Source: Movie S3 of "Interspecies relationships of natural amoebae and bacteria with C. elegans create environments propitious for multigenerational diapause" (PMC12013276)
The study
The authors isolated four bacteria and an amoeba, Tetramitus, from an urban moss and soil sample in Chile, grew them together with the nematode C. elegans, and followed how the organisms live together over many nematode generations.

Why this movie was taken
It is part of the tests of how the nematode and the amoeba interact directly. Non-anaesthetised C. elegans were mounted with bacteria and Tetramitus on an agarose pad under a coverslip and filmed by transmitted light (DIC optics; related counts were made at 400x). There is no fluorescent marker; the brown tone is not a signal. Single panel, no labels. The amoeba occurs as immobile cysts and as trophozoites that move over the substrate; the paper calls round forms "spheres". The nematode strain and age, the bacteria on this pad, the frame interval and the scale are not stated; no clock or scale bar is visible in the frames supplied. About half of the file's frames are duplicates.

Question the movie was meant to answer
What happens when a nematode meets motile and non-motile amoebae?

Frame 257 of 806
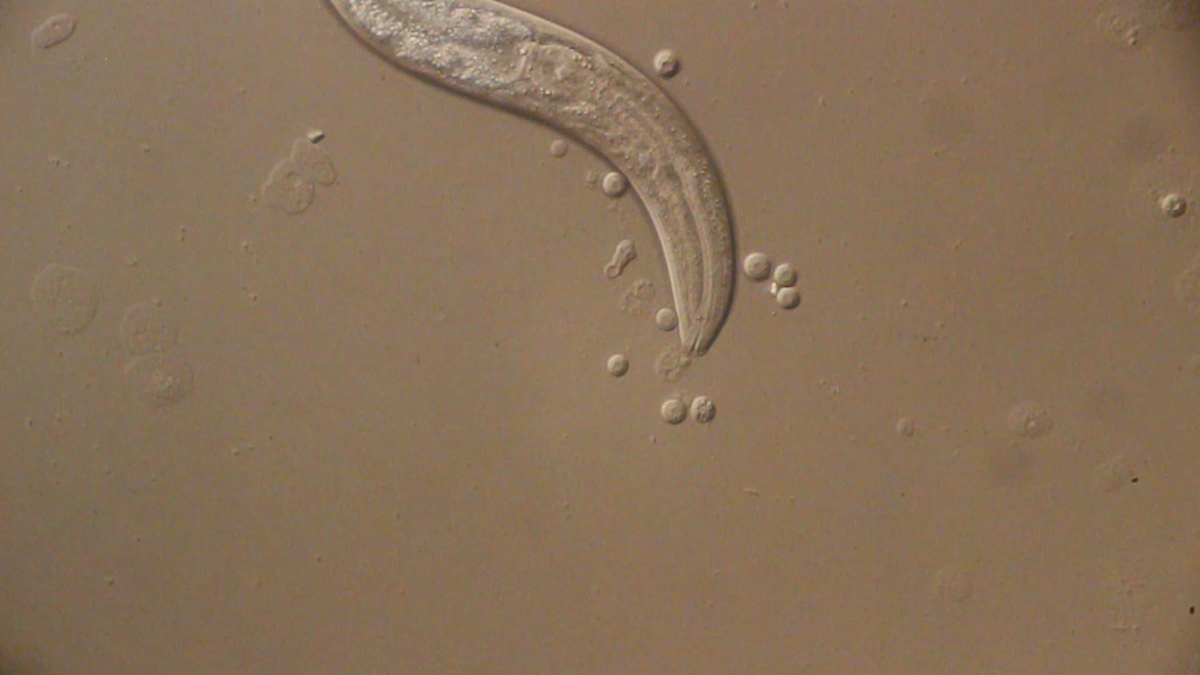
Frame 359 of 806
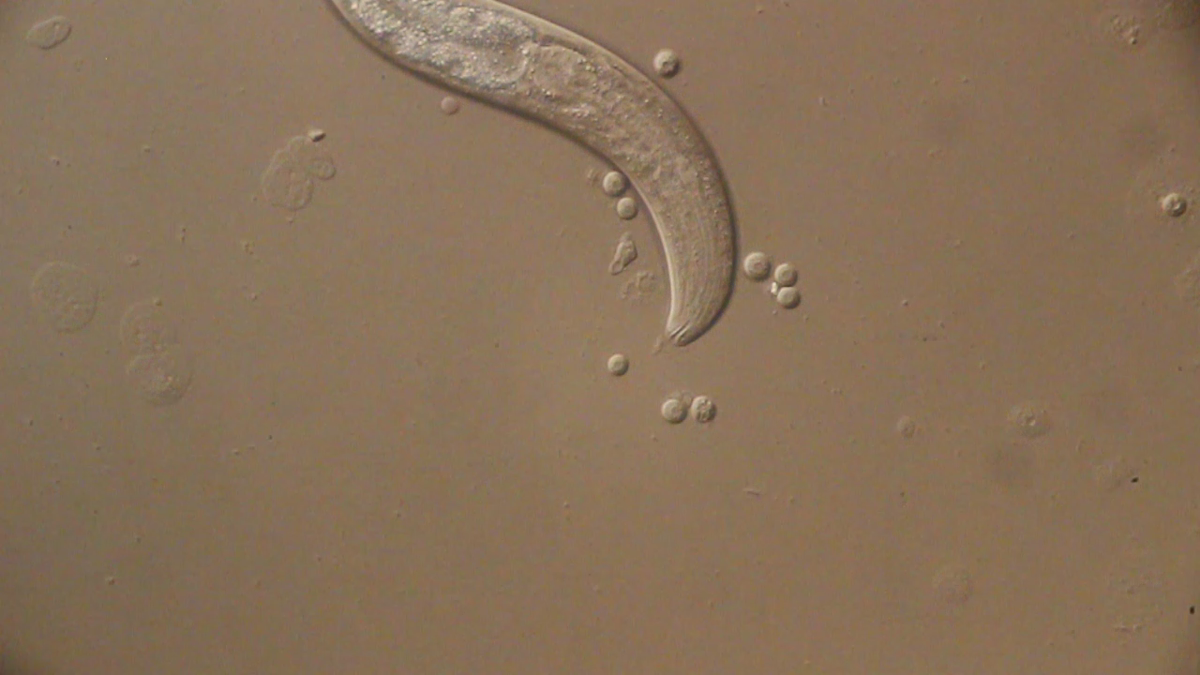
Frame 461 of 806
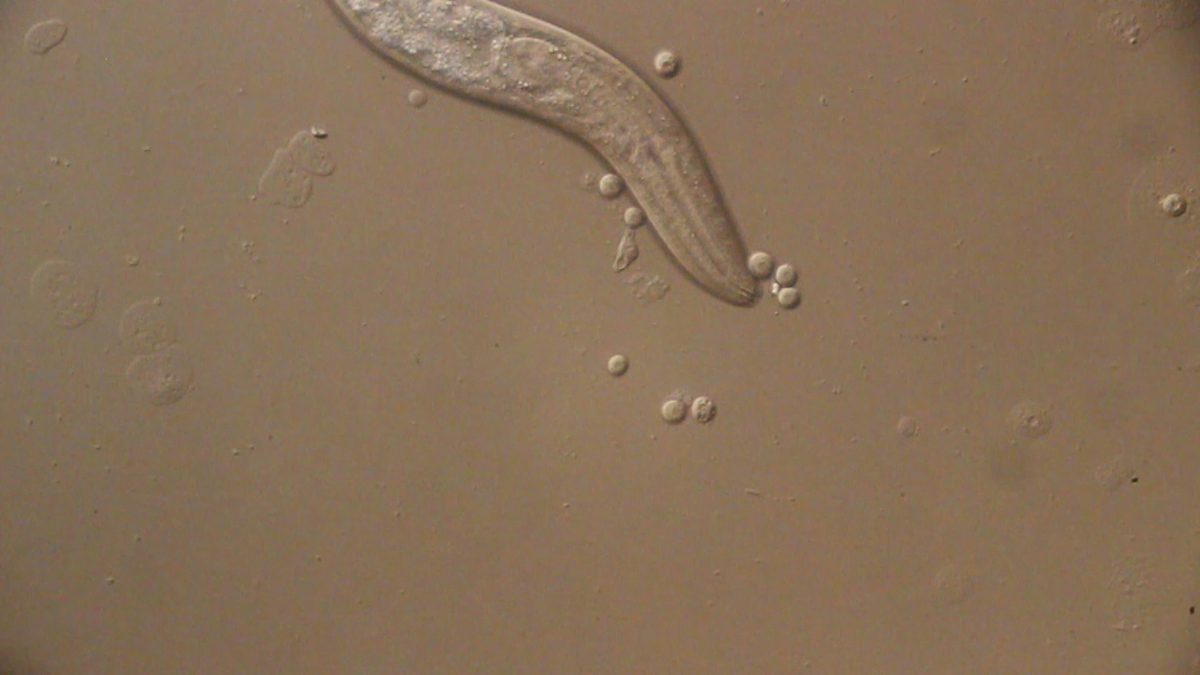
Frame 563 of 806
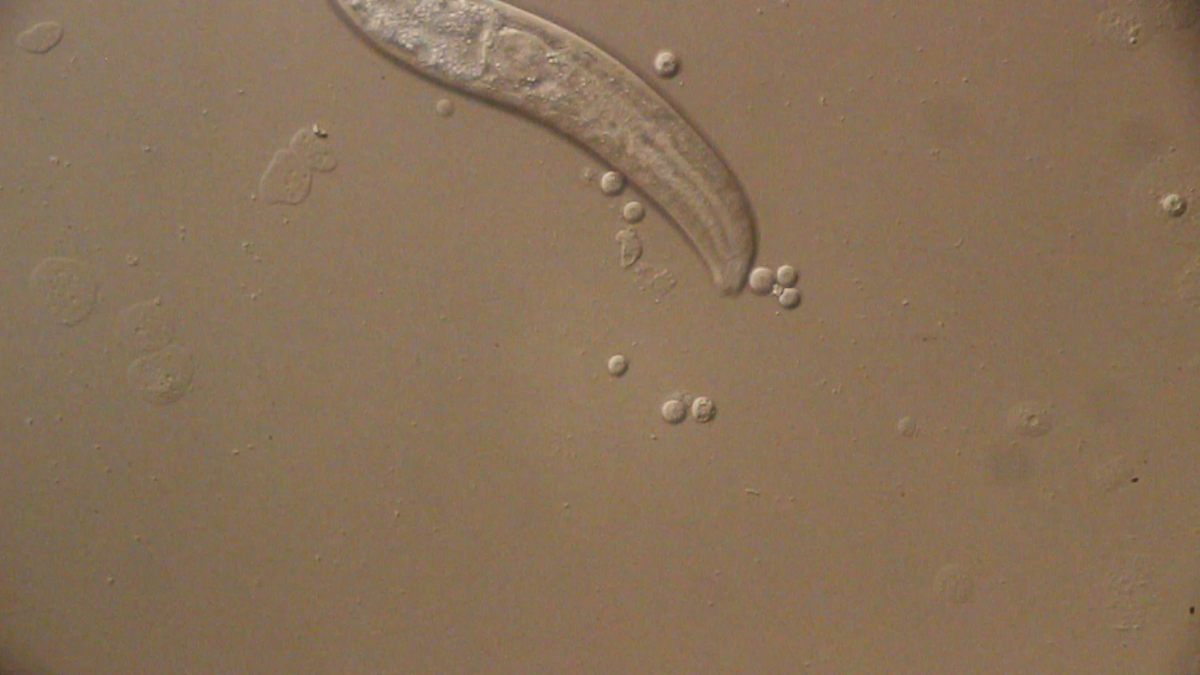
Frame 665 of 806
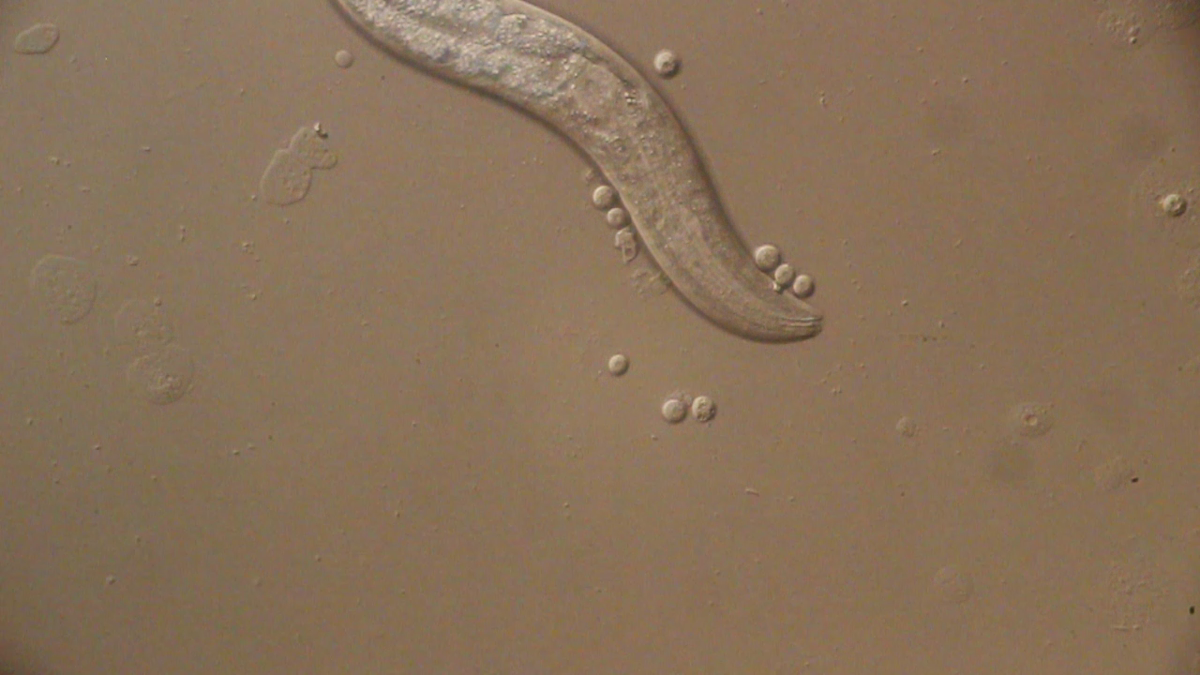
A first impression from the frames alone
A small round cell travels far along the flank, forward and back, while larger neighbours and free particles stay fixed. Seen: the small cell leaves the side of a larger sphere, moves steadily tailward to about frame 437, returns headward to about 552, then moves tailward again as the worm advances. The larger sphere it left barely moves, the sphere on the opposite flank keeps its place from frame 155 to 805, and bacteria-sized specks farther away hold their positions. There is therefore no general flow. Inference: a narrow fluid wedge or meniscus along the concave flank, squeezed by body bends, could pump only the loosest cells. The tailward run while the body is nearly still is the part this explains least well. Active gliding or a motile stage is possible, though no flagella are visible.

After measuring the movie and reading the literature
Feeding pulses move loose cells along a worm
In one filmed worm, two loose small round cells beside the body were kicked tailward in time with the feeding pump snapping shut, and so travelled far along the flank while five other round cells nearby stayed put.

A small round cell, perhaps a rounded amoeba (identity not tested), travels far along the worm's flank, back, and away again. It covers about 195 px tailward in frames 229-437, 58 px headward in 439-553 and 106 px tailward in 555-625. In 229-437, five of five other spheres shift by less than 1 px. The observation stands, with two changes that alter its meaning.

First, the run is not smooth. In 241-345 it consists of ten sharp tailward kicks with partial returns, every 10.6 file frames. Second, a second small sphere on the same flank, starting near the mouth, moves about 130 px tailward with kicks in step with the first (r=0.79), until it stops at the large neighbour.

The rhythm matches the worm's feeding pump. At two of two kicks inspected by eye the pharynx lumen has just closed; by index, five of six kicks fall at closing and one does not. At those moments anterior tissue jerks about 1 px headward and the cell moves about nine times as far the other way. Such steps, 26 of 105, carry the whole net tailward run. So while the body is nearly still, it is pumping. When the body later retreats or advances, the cell goes the opposite way.

This timing is seen; the cause is inferred. Nothing marks the liquid, and no bead, paralysed or non-pumping control exists. The best account is passive transport by liquid beside the worm. Mouth expulsion and body recoil cannot be separated. The fixed spheres do not rule out flow, because they may be gripped or stuck; size alone is not shown to decide, since one fixed sphere is barely larger than the movers.

Some measurements weigh against a simple ratchet. In 161-240 the pharynx opens but the cell is weakly coupled (r=-0.37), with a wider gap. In 439-553 the net movement is headward. In Movie S4 one cell moves 103 px tailward against a body advance of 17 px, with opposed steps (r=-0.65), but smoothly: the counter-movement repeats, the ratchet does not.

The source paper's text passages, Fig 7 and supplement text do not report this. That pharyngeal relaxation returns liquid to the environment is known (PMC6718421). What remains new is pump-timed stepping of cells outside the body, in two cells beside one worm: a neat by-product of known feeding mechanics, of modest weight.

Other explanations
1. Squeezing by body bends (first reader): may add to later drift, but the 229-437 run is carried by pump-timed jerks; about 0.07 as sole cause of that run. Curvature itself was not measured.
2. Active gliding or a flagellate stage: against, locking at zero lag to the worm, two cells kicked together, reversal with the body; flagella could not be resolved; about 0.03.
3. Sticking to the cuticle: against, cell and anterior tissue move oppositely in 2 of 2 movies; about 0.02.
4. Camera drift or tracking error: 5 of 5 fixed spheres <1 px; sampled crops of the final track centred; <0.01.
5. General chamber flow: fixed spheres do not exclude it, as they may be stuck, but it should not follow this worm's pump; about 0.02.

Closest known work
Nearest opened: PMC6718421 (passages). Pharyngeal contraction sucks suspension in; on relaxation excess liquid escapes to the environment, posterior to anterior, through marginal-cell channels. Same: outflow at the phase of the kicks. Different: inside the pharynx, nothing about objects outside.
PMC4791602 (passages): contraction opens the lumen, relaxation closes it; mentions pumping near 4 Hz. Same: phase. Different: pump control, no external flow.
PMC12013276 (source, opened): nematode suction on amoebae at contact only.
Not opened, listing only: PMC5832146, PMC11427329 (pump counting). Size-selective particle trapping in the pharynx is recalled, not found.
Left as new: pump-timed stepping of cells outside the worm, far behind the mouth, in one worm. No nearer report in checks, a limited title-and-abstract search.

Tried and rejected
Adaptive-template trackers drifted to the worm edge near 305-345. A first S4 comparison gave r=+0.94 because the body patch contained the cell; with clean patches the sign reversed. An S4 debris item near the head drifts about 150 px tailward with only weak relation to body steps (r 0.08-0.40), so not counted. Pump frequency in Hz abandoned: frame rate unknown. Size as the rule for which cells move: not supported, since a fixed sphere is nearly as small.

